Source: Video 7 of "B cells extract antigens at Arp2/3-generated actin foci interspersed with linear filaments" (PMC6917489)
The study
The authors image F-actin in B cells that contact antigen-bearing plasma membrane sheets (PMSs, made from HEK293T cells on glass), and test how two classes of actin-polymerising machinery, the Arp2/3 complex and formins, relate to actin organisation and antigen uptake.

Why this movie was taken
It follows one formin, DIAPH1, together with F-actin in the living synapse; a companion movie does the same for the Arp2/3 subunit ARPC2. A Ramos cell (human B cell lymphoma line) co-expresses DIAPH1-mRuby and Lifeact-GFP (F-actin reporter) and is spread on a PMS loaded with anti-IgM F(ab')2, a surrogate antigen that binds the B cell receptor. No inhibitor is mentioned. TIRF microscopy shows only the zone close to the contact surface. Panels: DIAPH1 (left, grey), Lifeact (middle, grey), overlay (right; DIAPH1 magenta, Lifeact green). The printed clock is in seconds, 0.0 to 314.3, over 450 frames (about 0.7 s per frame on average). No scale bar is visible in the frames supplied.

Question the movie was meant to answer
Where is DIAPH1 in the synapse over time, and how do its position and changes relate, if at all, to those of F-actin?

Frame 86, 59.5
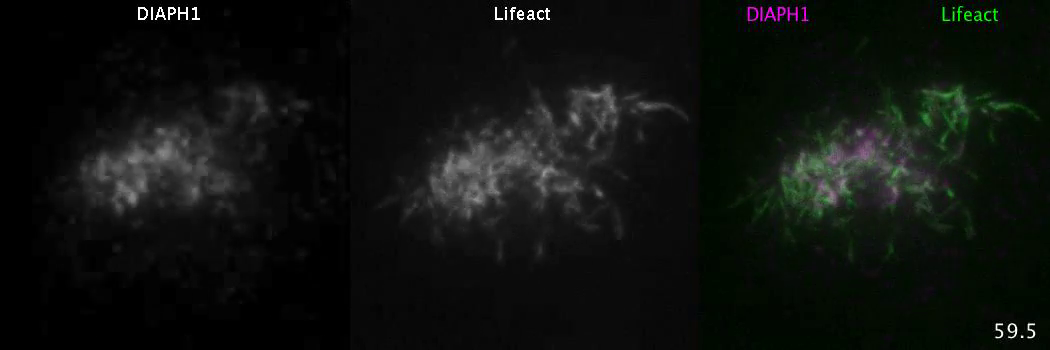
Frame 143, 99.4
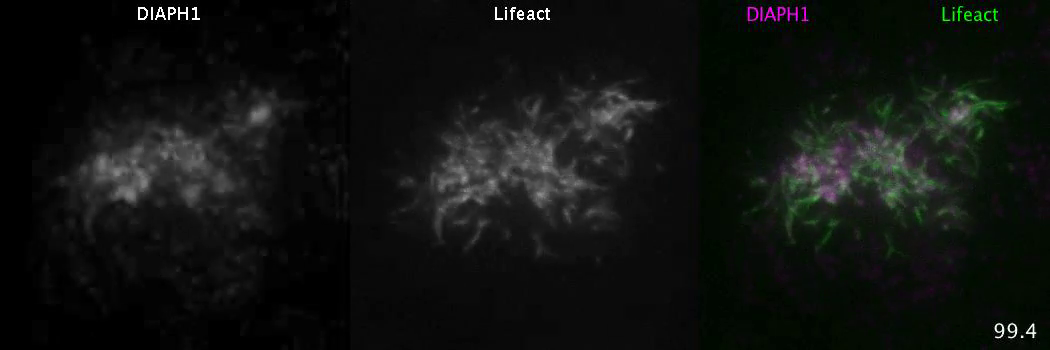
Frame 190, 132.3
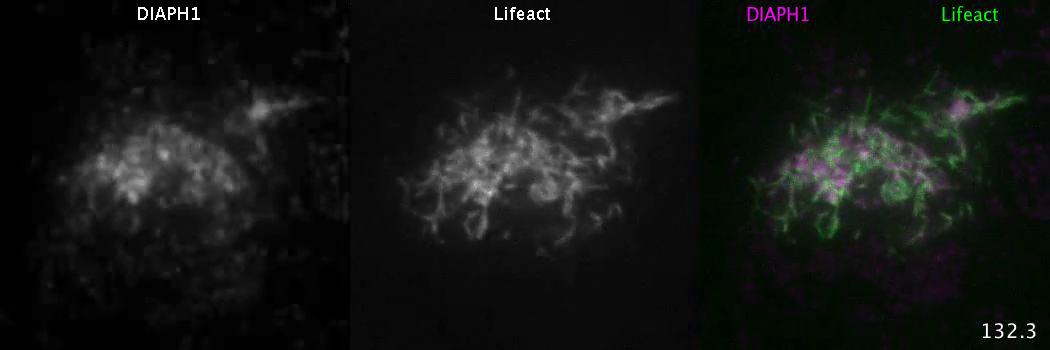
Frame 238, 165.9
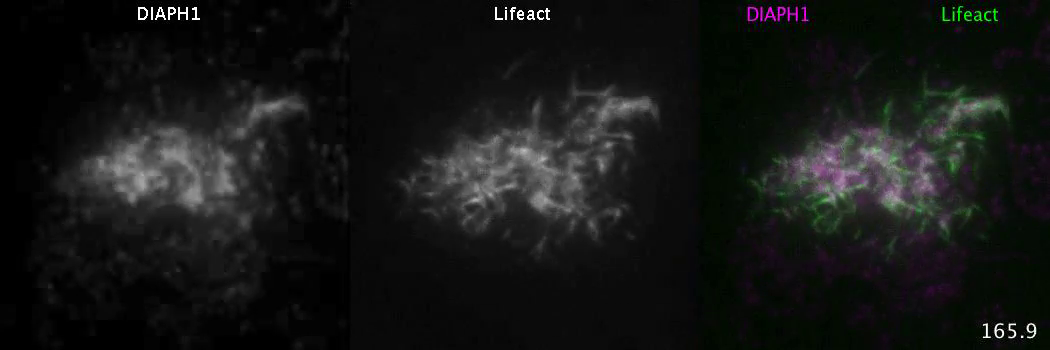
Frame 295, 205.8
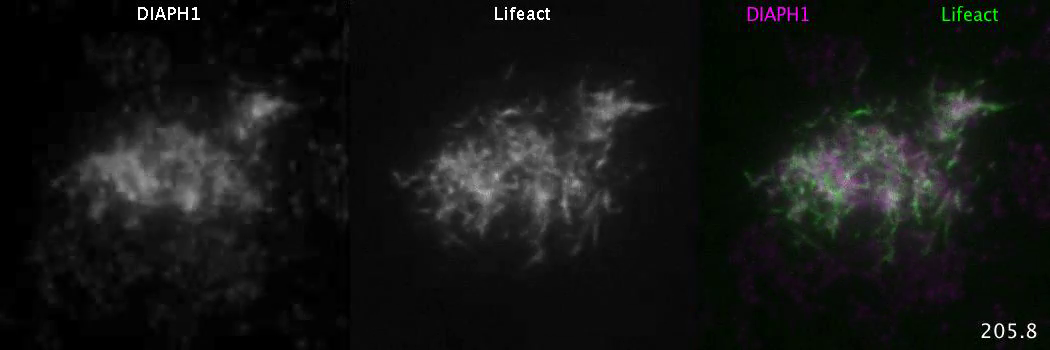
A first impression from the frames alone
Two nearly stationary DIAPH1 spots mark the ends of the mesh's inner edge for most of the movie. Seen: close-ups repeatedly show a compact DIAPH1 spot at almost the same place at the flank corner (e.g. frames 77, 116, 129, 142, 190, 231, 334, 360, 385, 411, 450). A second recurs at the inner-edge site (e.g. frames 77, 103, 142, 206, 231, 257, 295, 319, 360, 385). They come and go in brightness, but positions hardly shift while the fibres are rebuilt many times. The notes treat the second site mainly as an actin focus that DIAPH1 joins at about 160-206 s; the sheets suggest weaker DIAPH1 there already near 53 s, before the first dense actin focus, and again later. Until about 135 s the actin arches over a sparse gap between the two spots. Inference: these could be fixed anchors, such as adhesion-like or antigen-rich patches bound to the sheet, with arcs strung between them and RhoA-DIAPH1 activity held there. Positions were judged by eye in a mottled signal.

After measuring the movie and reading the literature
Some formin spots stay put while actin rebuilds
In one B cell touching antigen-coated membrane, one spot of the actin-building protein DIAPH1 keeps nearly the same place for five minutes while the actin there rises and falls, but it is one of about twenty lasting spots, not half of a special pair holding the ends of the actin mesh.

The tests that would decide the anchor idea cannot be run here: this cell has no antigen, adhesion, force or membrane channel and no mRuby-only control. What can be tested splits the observation in two.

The flank-corner spot is the most persistent DIAPH1 feature in the cell. It is a local maximum in 98% of frames and can be followed for all 314 s, in both the DIAPH1 and overlay panels. Block-shifted peaks never exceed occupancy 0.37; this site reaches 0.95. Its DIAPH1 excess holds while local actin more than halves, which bleed-through would not give. Fixed debris is unlikely but not excluded.

The inner-edge spot holds continuously only from about frame 225; earlier appearances are short and partly displaced, and actin brightens there first. It ranks eleventh of twenty persistent sites, so pairing these two is selection by eye. The gap between them is real but closes after about 161 s. Fibres cross both spots densely without enriched ends, which does not favour anchoring, though crowding can hide ends.

Antigen is visible only in other cells. In Video 12 antigen contrast at eight persistent DIAPH1 sites is above shifted controls early (3% of shifts as high), but not clearly later or over the whole movie. ARPC2 sites in Video 11 are clearly on antigen. An antigen link for some DIAPH1 sites therefore stays open.

Nucleator spots outlast actin spots in 4 of 4 two-colour cells, two of them ARPC2, so this is not special to DIAPH1. Blurring the actin channel shrinks the difference in Videos 7 and 6 but not in 11 and 12. Minutes-long DIAPH1 persistence is seen in one cell. Video 12, only 54 s long, has 0 of 96 tracks of 50 s, against 27% here, so the long persistence did not repeat. DIAPH1 does follow actin more loosely than ARPC2, which the paper already says in words.

Best reading, about 65%: slowly changing DIAPH1-rich patches, with membrane contact contributing; dye is patchy in a comparable cell. That cause is inferred. The paper plots actin focus lifetimes of seconds but shows no DIAPH1 persistence in the figures I viewed. What is left as new is one well-measured long-lived spot and a population around it in a single cell. The deciding experiment is DIAPH1 with a membrane dye and labelled antigen over several cells, beside mRuby alone.

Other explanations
1. Fixed anchors (adhesion- or antigen-bound, arcs strung between): about 10%. For: flank spot lasts 314 s, independent of actin amount; in Video 12 antigen contrast at 8 persistent DIAPH1 sites is above shifted controls in the early third (13.4 v 0.4 ± 6.9, 3% of shifts as high). Against: middle third 8.5 (11%), late -0.2 (40%), whole movie 7.2 (10%), and only 4 of 8 sites show antigen; Video 11 ARPC2 sites are clear late in the movie (33.3 v -0.6 ± 4.4). Whole-map DIAPH1-antigen correlation in Video 12 is 0.19, null maximum 0.18, so an antigen link is not excluded. Also against: second spot stable only from about frame 225, many equal sites, no fibre-end enrichment.

2. Membrane topography or close contact brightening both colours: about 17%, and likely a contributor. For: shared map r 0.81; membrane dye is visibly patchy in a Ramos synapse in Fig 3 supplement 1. Against as sole cause: flank DIAPH1 excess holds while its Lifeact more than halves.

3. Static red debris or sheet autofluorescence: about 5% for the flank spot. For: constant additive excess over a growing surround. Against: it wanders about 5 px in y while background moves under 1 px; Lifeact has a persistent site there too (0.69).

4. Bleed-through, random mottle or codec freezing: about 3%. Against: r 0.03; null occupancy; added noise barely changes lifetimes; same track in the overlay panel, though that shares one video file.

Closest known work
Nearest: PMC6917489 (source; passages and figures opened). Same movie and protein: DIAPH1 spots, loose coupling to foci, fibre outgrowth. New here: how long such spots hold place, in one cell.

PMC9142150 (passages opened): mDia1 at the outer edge of the B cell synapse makes arcs that flow inward with integrin ligand. Same formin; moving arcs, no fixed DIAPH1 spots in the passages read.

PMC6599028 (passages opened): central B cell actin patches, lifetime increased by antigen, site of extraction; vinculin, phospho-paxillin and fascin not colocalised. Actin, not formin.

PMC4546610 (passages opened): Drosophila Diaphanous at a podosome-like fusion site with the same dynamics as its actin focus; here DIAPH1 follows actin only weakly.

PMC4355629, PMC10715734 (abstracts only): WASP/N-WASP-dependent actin foci in T and B cells; no formin persistence in the abstracts.

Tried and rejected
Two-spot anchor model: not supported by site ranking, continuity or fibre-end density. My first draft said Video 12 DIAPH1 sites show no antigen excess; that used only the late third. The early third is above controls, so the claim is withdrawn. Gaussian centroid fits: widths ran to the bound; replaced by DoG centroids. DIAPH1-Lifeact co-movement: weak, r -0.06 to 0.39 over four sites, does not show that the spot and actin move together. Background-spot jitter was as large as or larger than that of the flank spot, so registration shift was used instead. Fixed-pattern comparison Video 7 v 6 returned nan; Video 6 median r nan from one invalid site; neither used. Full-movie lifetimes not comparable between movies, so a 54-s window was used; pixel scales may differ.

